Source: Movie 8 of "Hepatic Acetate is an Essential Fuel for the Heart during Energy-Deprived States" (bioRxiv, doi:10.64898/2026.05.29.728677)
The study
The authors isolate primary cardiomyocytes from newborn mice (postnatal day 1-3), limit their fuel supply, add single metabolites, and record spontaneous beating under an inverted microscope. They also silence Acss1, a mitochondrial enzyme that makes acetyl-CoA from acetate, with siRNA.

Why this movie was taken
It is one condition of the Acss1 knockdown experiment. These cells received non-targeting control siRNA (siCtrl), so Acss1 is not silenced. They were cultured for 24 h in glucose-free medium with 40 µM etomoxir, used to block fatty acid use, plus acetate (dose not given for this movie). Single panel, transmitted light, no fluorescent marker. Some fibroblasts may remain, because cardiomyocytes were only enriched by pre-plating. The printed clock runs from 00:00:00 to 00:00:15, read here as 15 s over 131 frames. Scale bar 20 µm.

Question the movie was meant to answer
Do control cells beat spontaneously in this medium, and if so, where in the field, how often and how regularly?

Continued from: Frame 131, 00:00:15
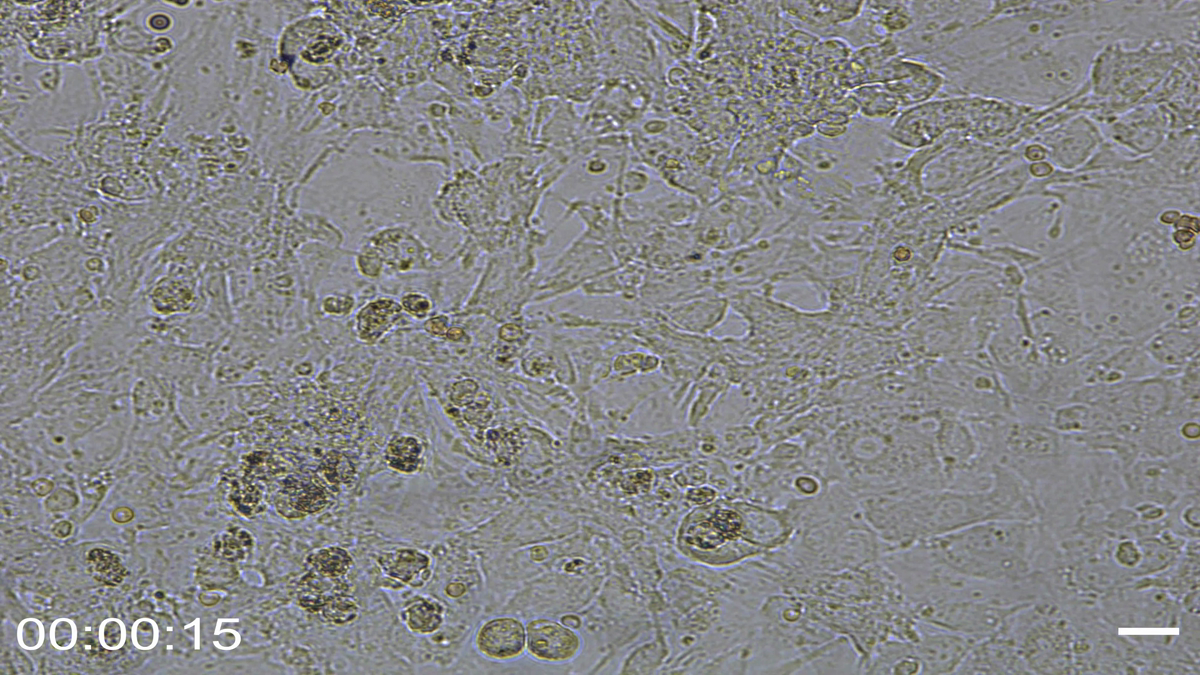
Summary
Neonatal cardiomyocytes can excite themselves: calcium entry triggers release from the sarcoplasmic reticulum, myosin shortens the cell, and ATP-dependent calcium removal and cross-bridge release let it relax. With glucose absent and etomoxir intended to block long-chain fatty acid entry, intact Acss1, a mitochondrial enzyme especially abundant in heart (PMC7689297), could feed acetate carbon into the TCA cycle as acetyl-CoA.

The culture beat from the first half-second to the last frame. At each beat, patches across most of the layer shortened almost together: the granular mass in the upper right, the cells around the two bare spaces right of centre, the central and upper-left patches and the lower edge. Typical displacements were 0.5-1.5 µm, converging on the middle of several patches and reversing within one or two sampled moments. A loosely tethered body beside the lower-left cluster was carried about 6 µm in the larger beats. Smooth areas at lower right stayed still. Beat size did not decline over 15 s, and no contracture or detachment appeared. Erythrocyte-like bodies drifted slowly by about 2-3 µm without returning.

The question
Control cells clearly beat spontaneously in this medium, and over most of the field. I count about 40-45 beats in 15.6 s, depending on the region, or roughly 2.8 per second (about 170 per minute), with no slowing. Most intervals are 0.24-0.36 s; a few reach 0.5-0.7 s. The rhythm is fairly regular, least so in some early seconds. Because sampling is every 0.12 s and a twitch lasts about as long, some long gaps may hide missed beats, so beat-to-beat variability is only an upper estimate. The interval lies within the 0.12-5.3 s range of mean intervals reported for single mouse cardiomyocytes in culture (PMC8178324).

Companion recordings help with acetate's role. Control cells in glucose beat similarly fast. Control cells in etomoxir without acetate, and Acss1-silenced cells in etomoxir with or without acetate, show no comparable field-wide beating. That pattern fits acetate supporting contraction through Acss1, but it rests on one field per condition and beating is an indirect readout of ATP.

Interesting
First, distant patches beat together, so the layer is probably electrically coupled. I am confident of the near-synchrony. The upper-left patch lags the lower cells by roughly 0.04 s, which could be slow conduction or a longer contraction; my confidence in the cause is low. Fast calcium or voltage imaging would show where beats start and how they spread.

Second, a few beats are seen in only part of the field, such as one in the lower half near 2.3 s. Local conduction failure would matter, because low ATP can open KATP channels and weaken excitation, but a brief twitch falling between samples is at least as likely. Imaging at 50 or more frames per second would decide this.

Third, dark granular cells in the lower left hardly move while thin tissue beside them does. They could be dying, storing lipid because fatty acid oxidation is limited, or damaged during isolation. My confidence is low. A neutral-lipid dye with a viability dye, with and without etomoxir, would test this, and ¹³C-acetate tracing would show whether acetate carbon enters the TCA cycle of the beating cells.

